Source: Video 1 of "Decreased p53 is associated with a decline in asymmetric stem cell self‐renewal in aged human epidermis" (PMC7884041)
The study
The authors compare skin from adult and aged people, using tissue sections and freshly isolated keratinocytes, to ask how stem cell division and differentiation relate to age and to p53 and Notch signalling.

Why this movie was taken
It belongs to a check for endoreplication, meaning copying of the genome without subsequent cell division, in cultured keratinocytes. Cells isolated from fresh human skin were grown in 154CF medium at 37°C with 5% CO2 and imaged in an Incucyte system. Images were taken every 20 min for 7 days, and each cell and its later divisions were tracked by hand. The view is a single panel of greyscale transmitted light with no fluorescent marker. Green and blue boxes were added by the authors to mark individual cells; the text mentions only the green box, and the meaning of the blue one is not stated. Whether the donor was adult or aged, the part of the recording shown and the scale are not given.

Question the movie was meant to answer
What happens to individual keratinocytes in a colony over time, and does each one that starts to divide produce separate daughter cells?

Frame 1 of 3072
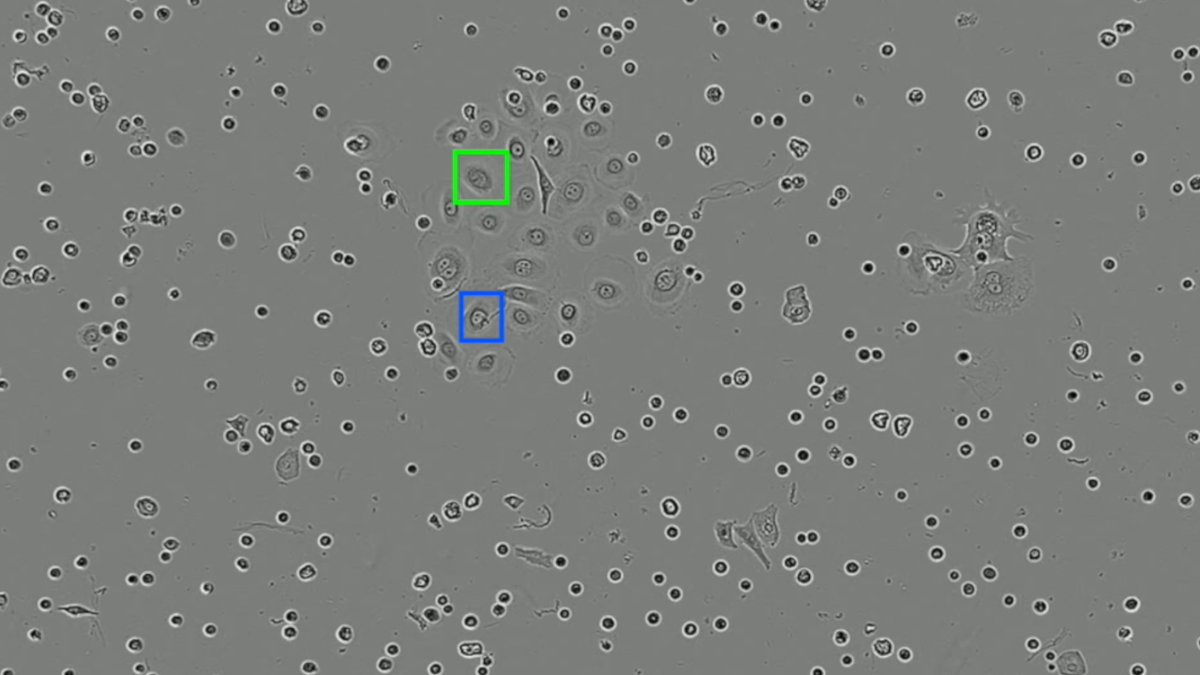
Human epidermal keratinocytes, freshly isolated from skin, have settled and formed a small colony of roughly thirty cells, and the experiment asks whether each one that enters mitosis finishes by splitting in two. In skin, basal keratinocytes divide to renew themselves or supply differentiating cells. In culture they grip the substrate through integrins, and 154CF is typically used at low calcium, which favours proliferation over tight stratification. A dividing keratinocyte normally rounds up, segregates its chromosomes, pinches apart and respreads within an hour or two, so 20-min sampling should catch most divisions. Endoreplication would instead leave one cell with an enlarged nucleus, or two nuclei if only cytokinesis failed. Without a DNA marker, genome content has to be inferred from these outcomes.

At present the colony is mostly in interphase: its cells are thinly spread and loosely packed, with oval nuclei and dark nucleoli. Both boxed cells are flat and each seems to have one nucleus. A large cell at the colony's edge has what may be two nuclei, hinting at an earlier incomplete division, though overlap could look the same. The slender, pointed cell within the colony is possibly a melanocyte or fibroblast. The many small, round, refractile cells around it probably never attached, being dead or differentiated.

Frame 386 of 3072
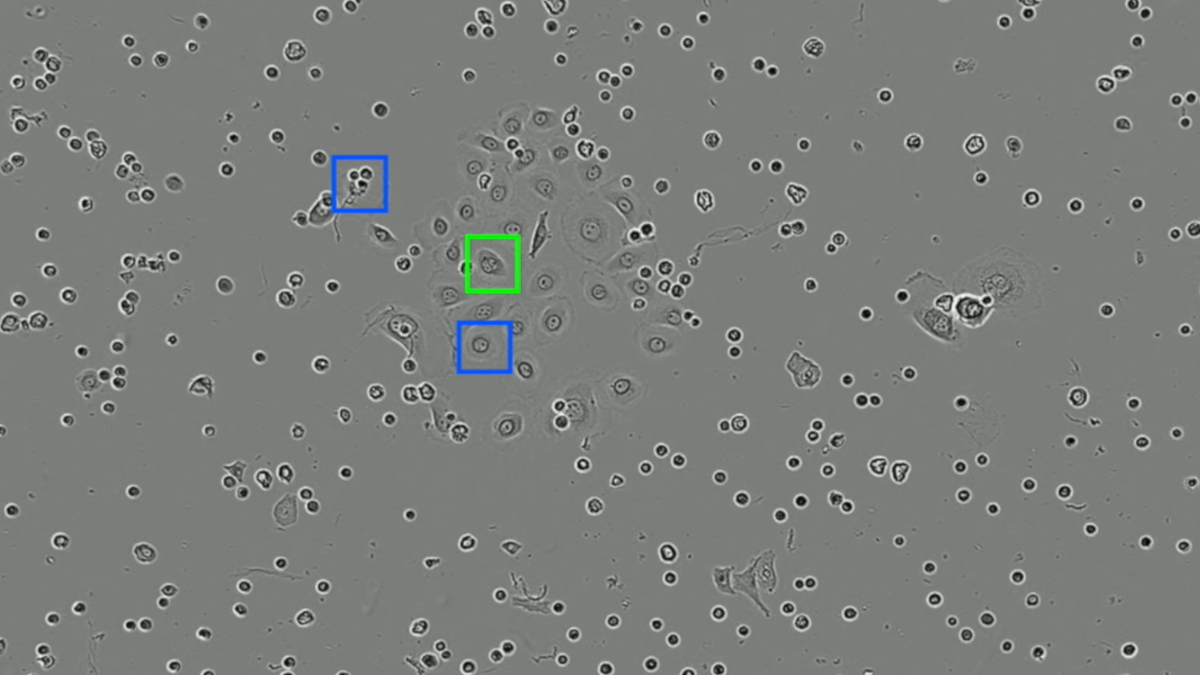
The two marked keratinocytes both entered division, with different outcomes. The green-boxed cell rounded into a sphere of ordinary mitotic size with its chromosomes lined up, then furrowed into two elongated bodies that spread apart but still seemed joined. Some five images after the furrow appeared, about 100 min if each image is 20 min, the bodies drew back into one spread cell. Two abutting nuclei with a clear boundary between them then lay inside one outline, and that boundary has since become fainter. This fits mitosis followed by failed cytokinesis, probably because the intercellular bridge regressed before abscission; re-fusion after full separation is less likely. Such a cell would hold a doubled genome without skipping mitosis, although DNA was not measured. In other cells, extra centrosomes left by failed cytokinesis can stabilise p53 and block cycling (PMC5287111), though primary fibroblasts can escape arrest (PMC554097).

The blue-boxed cell rounded a few images later, pinched and gave two separate daughters within two to three images, a useful comparison in the same colony. One respread with a single nucleus and stayed. The other crawled out as a spread, nucleated cell trailing a thin tail, and then gathered several refractile round bodies, so debris now covers a cell that had clearly attached. Neighbouring keratinocytes keep rearranging, and the large, possibly binucleate cell has crawled off the colony's edge.

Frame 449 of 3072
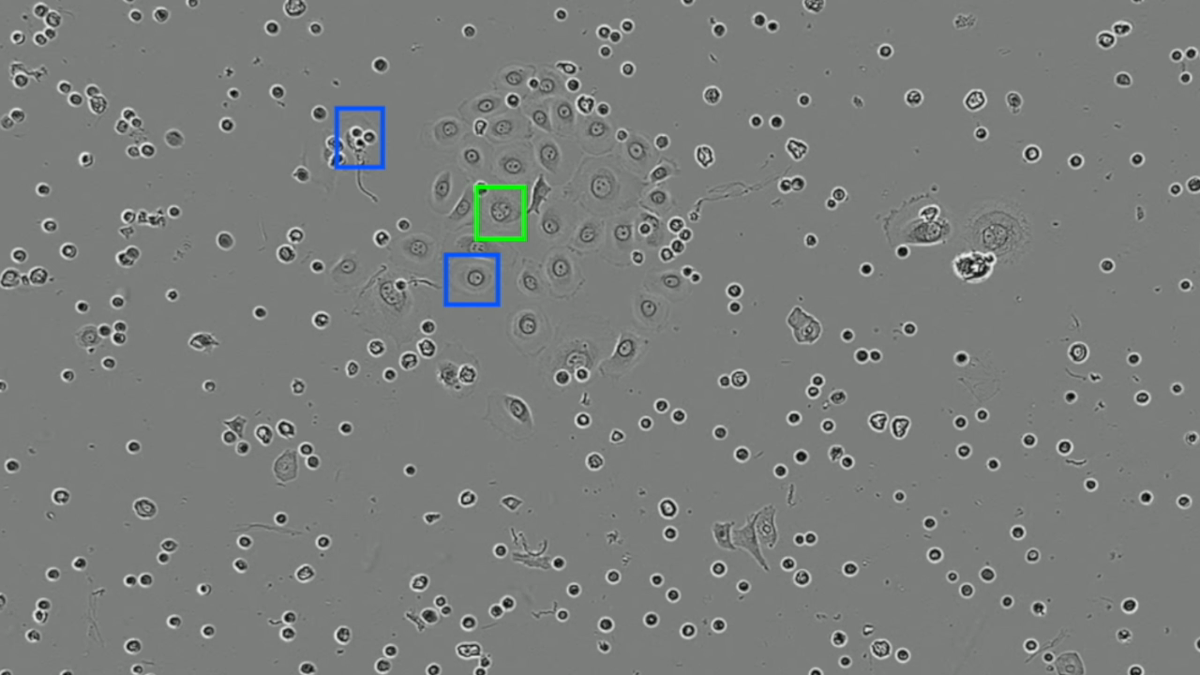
The green-boxed keratinocyte stays a single interphase cell and has not resumed separating, which strengthens the case for failed cytokinesis. It has flattened, and its nuclear material now forms a broad, round mass with several nucleoli, larger than most neighbours' nuclei. Dark lines still cross that mass, so the two sister nuclei are probably pressed together near the cell centre, where microtubules and centrosomes tend to draw them. Unlabelled light cannot prove that two envelopes remain. No new rounding is seen, so nothing yet shows whether the cell can re-enter the cycle.

The blue-boxed sister inside the colony remains flat with a single nucleus and prominent nucleolus, as expected after a completed division. Around the other marked sister, a thin spread margin shows beneath the refractile bodies, as expected if the cell below them is alive and attached. Nearby keratinocytes keep respreading and shifting position, so the colony remains motile.

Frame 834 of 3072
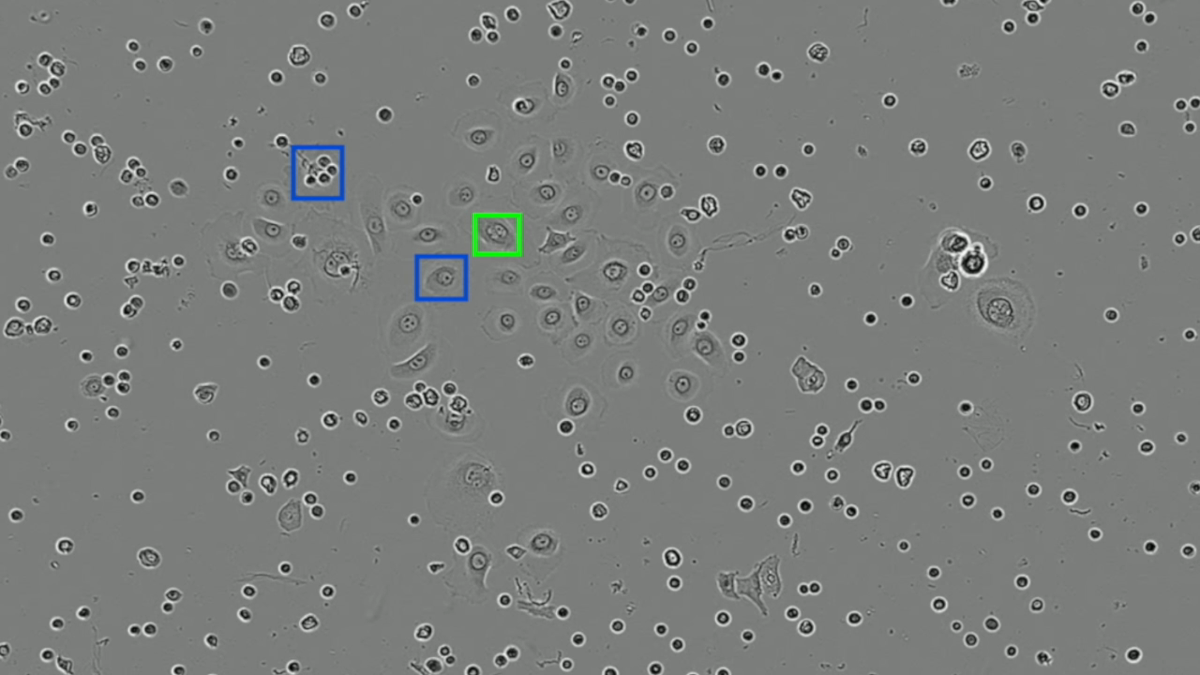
Neighbouring keratinocytes are still cycling while the green-boxed cell stays in interphase, so its failure to divide again is unlikely to reflect conditions that stop the whole colony. Midway through the interval, two cells beside it rounded into spheres at the same time, one with a visible metaphase plate. By the next image both had become blebbing double bodies, and one image later four small daughters lay in their place. Rounding to separate daughters thus took only two or three images, well under the time the green-boxed cell spent trying to part. The green-boxed cell elongated and then became more compact, without rounding up. A boundary between two halves, each with nucleoli, reappears in many images, which favours two nuclei pressed together over one. Arrest after failed cytokinesis, perhaps through p53, is possible, but so is a long interphase.

The blue-boxed sister in the colony remains flat with one nucleus. A nucleus became visible for a time beside the refractile bodies around the other sister, supporting an attached, living cell there. The colony has loosened, with wider gaps and cells moving outward, consistent with weak cadherin adhesion if calcium is low.

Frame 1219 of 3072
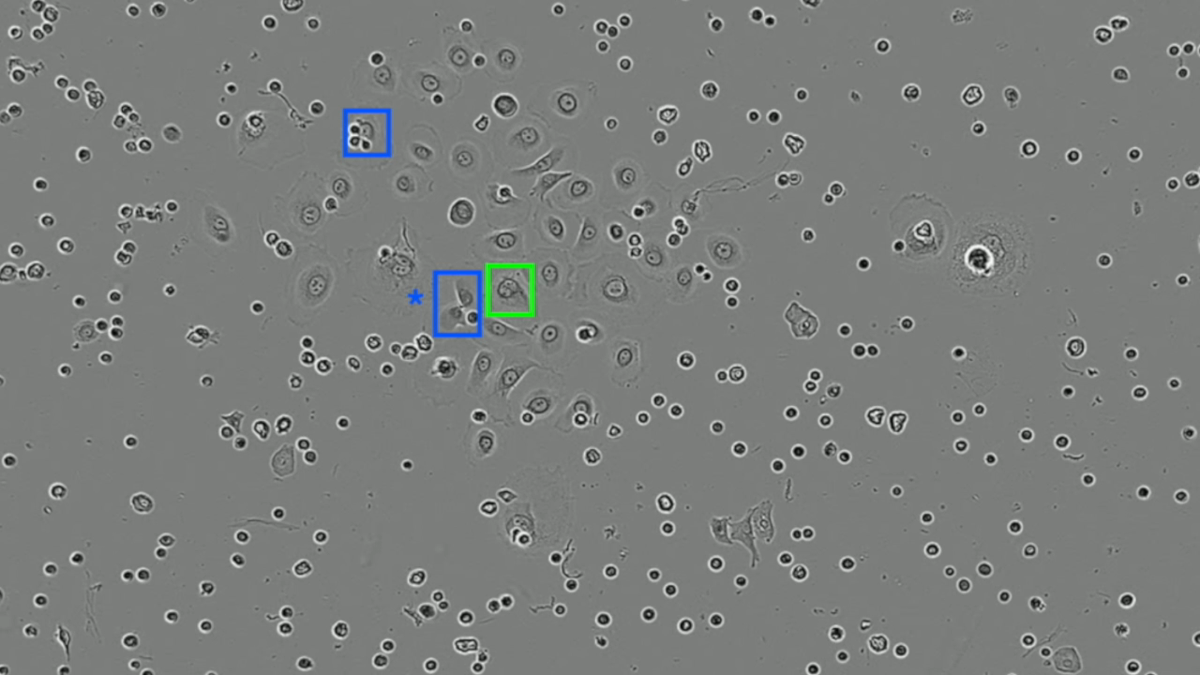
The keratinocyte in the blue box inside the colony has gone through a second mitosis, showing that its lineage kept cycling after its first complete division. It stayed flat with a single nucleus for most of the interval, then contracted with a bar-like metaphase plate, and an asterisk was placed beside it. In the next image two chromosome masses lay apart, and after that two small, narrow bodies, so it passed from metaphase to cleavage in about two images. This comes roughly 76 images after its previous cleavage, or about 25 h at 20 min per image. Freshly isolated keratinocytes in the same medium cycle in 19 h in expanding colonies and 30 h in differentiating ones (PMC10935907). The daughters may still share an intercellular bridge, and the green-boxed cell passed through a similar two-body stage before reverting, so final separation is not yet shown.

The green-boxed cell remains in interphase without rounding. Its nuclear region is clearly divided in two, each half with nucleoli, so it has very probably stayed binucleate. Lagging behind the blue-boxed lineage fits a delay or arrest after failed cytokinesis, but cell-cycle lengths vary and p53 is not observed here. The other blue-boxed sister stays attached without clear division. Elsewhere, a few large, rounded cells are probably in mitosis.

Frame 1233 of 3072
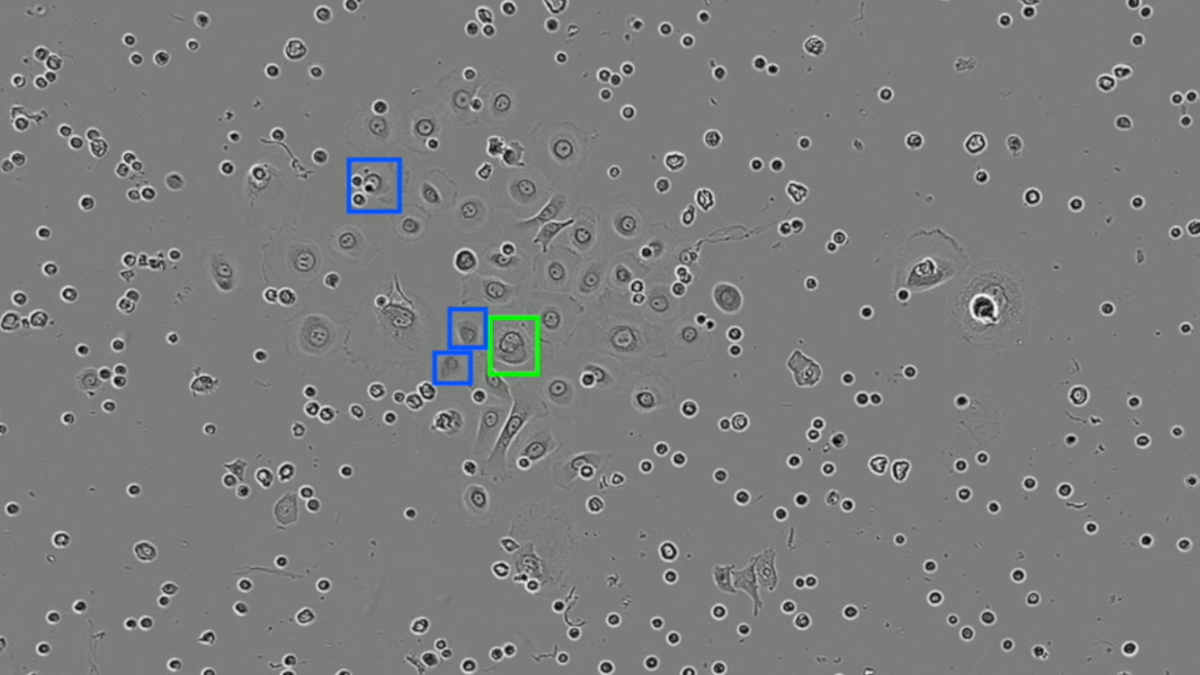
The blue-boxed keratinocyte has very probably completed its second cytokinesis. Its two daughters, narrow and touching before, have flattened and drawn apart, each with one nucleus and now its own box. This is the step at which the green-boxed cell reverted, whereas these sisters respread separately. A thin intercellular bridge could persist below resolution, so abscission itself remains inferred.

The green-boxed cell still has not divided. Its angular outline has become a compact oval. The nuclear region fills one end, still divided into two unequal lobes with nucleoli, while the other end is cytoplasm with a raised, curved edge. The lobes fit two abutting nuclei. The compaction could precede mitotic rounding, but the nuclear outline persists, so mitosis has not clearly begun.

Elsewhere, a rounded keratinocyte was replaced by two rough, adjacent bodies, probably blebbing daughters, though a fragmenting dying cell could look similar. A formerly spread cell at the colony's edge has contracted, probably entering mitosis. The outlying blue-boxed sister remains attached, with one visible nucleus.

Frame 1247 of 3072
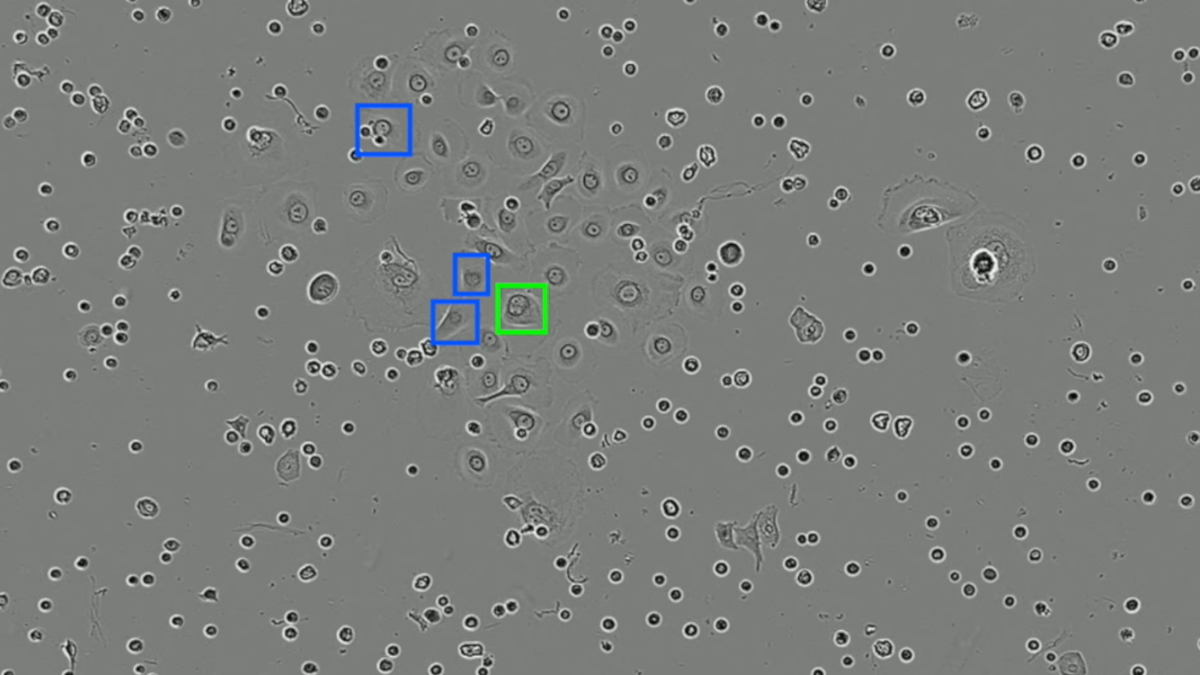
Several keratinocytes are passing through mitosis at staggered stages, and one outcome settles an earlier doubt. The two rough bodies near the colony's top have been replaced by two flat, nucleated cells, so they were very probably blebbing daughters rather than a dying cell. The dense round cell near the centre has become two irregular bodies, likely at or just after cytokinesis. A flat cell at the colony's left edge has rounded up, and the contracted cell on the opposite side is rounder still, as expected when cortical actomyosin tightens and adhesions loosen.

The green-boxed cell has not joined them. It has become angular again, so its compaction did not lead to rounding. A line still divides its broad nuclear region into two parts with nucleoli, consistent with two nuclei pressed together.

The new blue-boxed daughters remain separate. The lower has spread further, with a raised edge, while the upper stays compact.

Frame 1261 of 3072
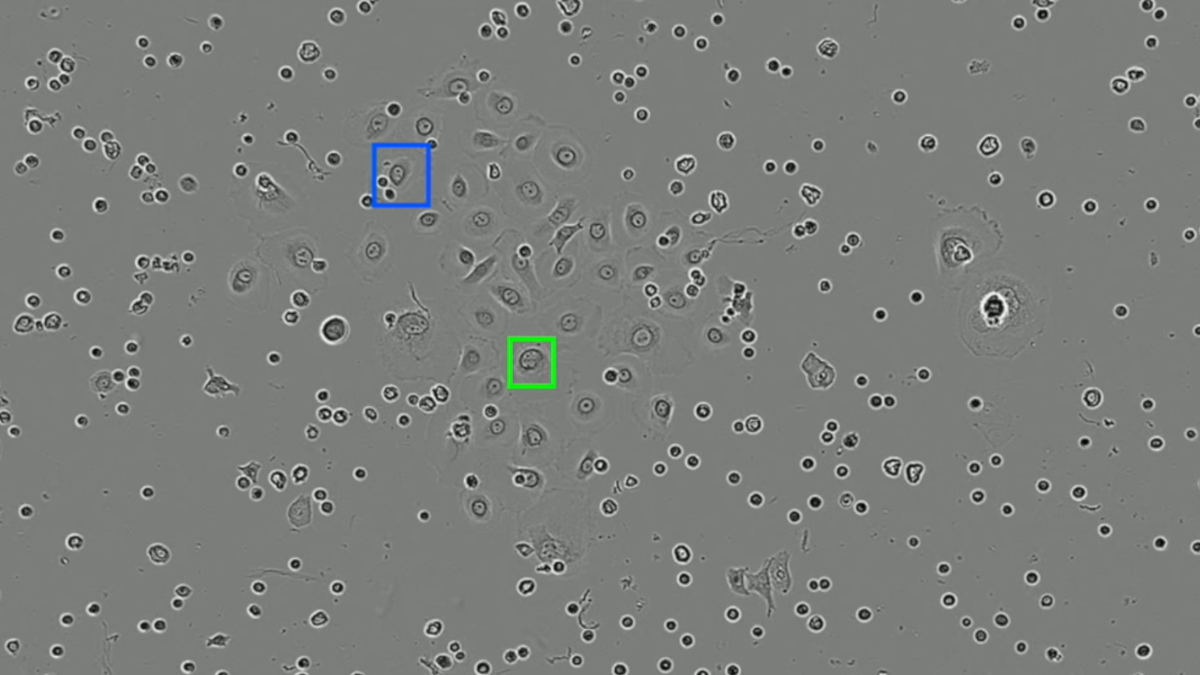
Two more keratinocytes are at late stages of mitosis, and the colony's other divisions are ending in separate cells. The two irregular bodies near the centre have flattened into narrow cells, each with its own nucleus, as daughters do when cortical tension falls and integrin adhesions re-form. The rounded cell at the colony's right edge has become a cluster of lumpy bodies, probably blebbing through cytokinesis, though death is not excluded until daughters respread. The left-edge cell is still rounded, so its chromosomes have probably not yet separated.

The blue-boxed daughters have lost their boxes but are still present as two flat, single-nucleus cells that have drawn further apart. This strengthens the case for completed cytokinesis. The outlying sister remains in interphase.

The green-boxed cell does too. A nearly continuous outline surrounds its whole nuclear region, which is larger than most neighbours' nuclei, but an internal line still separates two lobes that each hold nucleoli. With its history of two distinct nuclei, this fits a binucleate cell better than one fused nucleus, although a deeply lobed nucleus cannot be excluded.

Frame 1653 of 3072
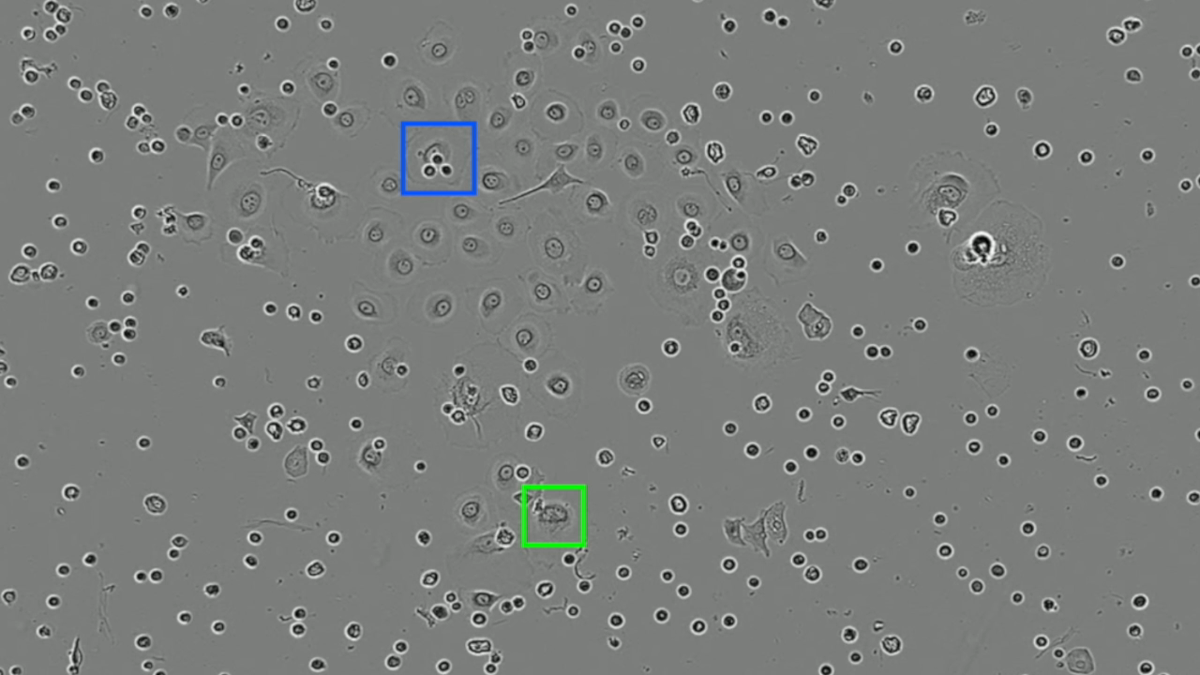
The green-boxed keratinocyte has crawled out of the colony without dividing, so its failed cytokinesis has not stopped it from moving. It travelled persistently outward at a nearly steady pace throughout, ending among a few cells beyond the colony's lower edge. Protrusion and adhesion turnover therefore still work, although no mitotic rounding is seen in it. The two lobes of its nuclear region stayed visible at first, but its centre then became coarse and irregular, so nuclei can no longer be counted. Vacuoles, folds or early deterioration could all contribute.

Division continues elsewhere: the lumpy body at the right side gives way to two flat cells, confirming a division, and several other colony cells round up at different times.

The remaining blue-boxed sister now lies within the colony and has spread more widely, again without visible division. In other keratinocyte cultures, such enlargement often accompanies differentiation. Because this cell separated normally, a long interphase alone cannot be attributed to failed cytokinesis, which weakens that explanation for the green-boxed cell.

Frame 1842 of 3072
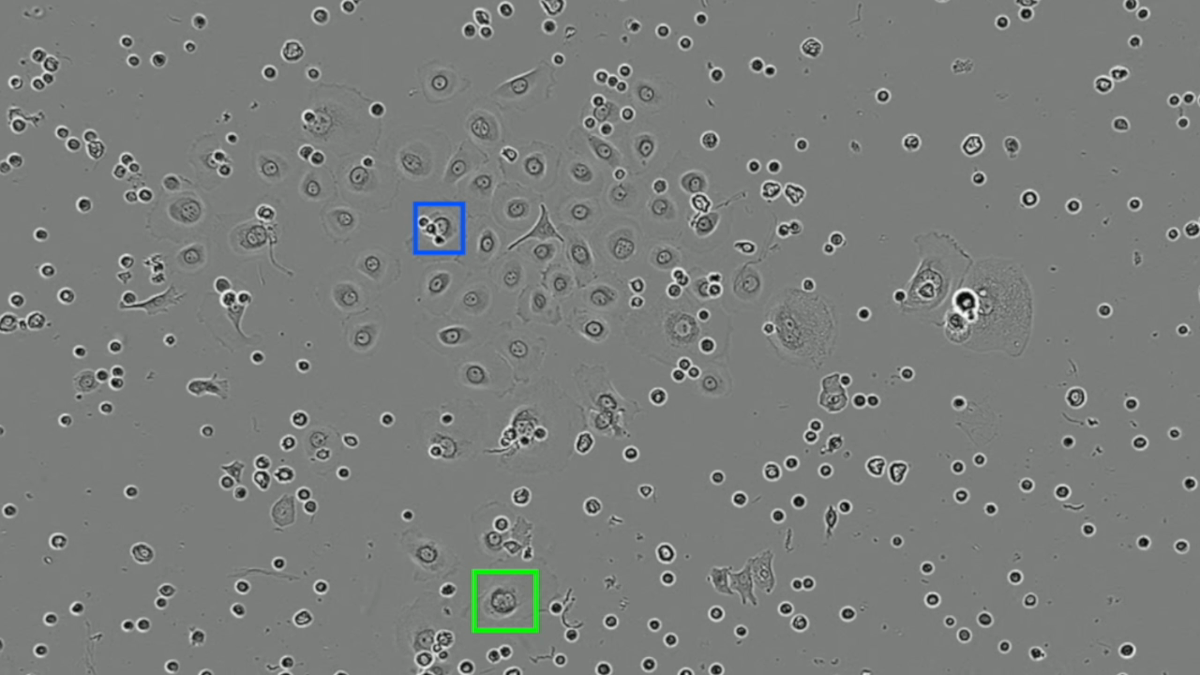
Keratinocytes in the colony keep proliferating while the green-boxed cell stays in interphase. One cell beside the blue box rounded into a dense sphere, became lumpy within an image and then gave way to flat cells. Later, a cell near the colony's centre did the same and parted into two narrow daughters, which separated. The colony's centre now holds many small, single-nucleus cells, as expected from recent divisions.

The green-boxed cell kept crawling at a similar pace, outward and then sideways, and had begun to turn back toward the colony by the end, once the whole-field shift is allowed for. Its coarse centre passed through a smoother oval and is now a rounded region with several nucleoli, so lasting deterioration looks less likely. It shows no mitotic rounding, but whether it has left the cycle remains unknown.

Below the colony, two initially separate cells converged until their nuclear regions nearly touched. This shows how contact or overlap can mimic a binucleate cell, so appearance alone is weaker evidence than tracked history. The blue-boxed cell became more compact with one visible nucleus, so its earlier spreading was reversible and says little about differentiation.

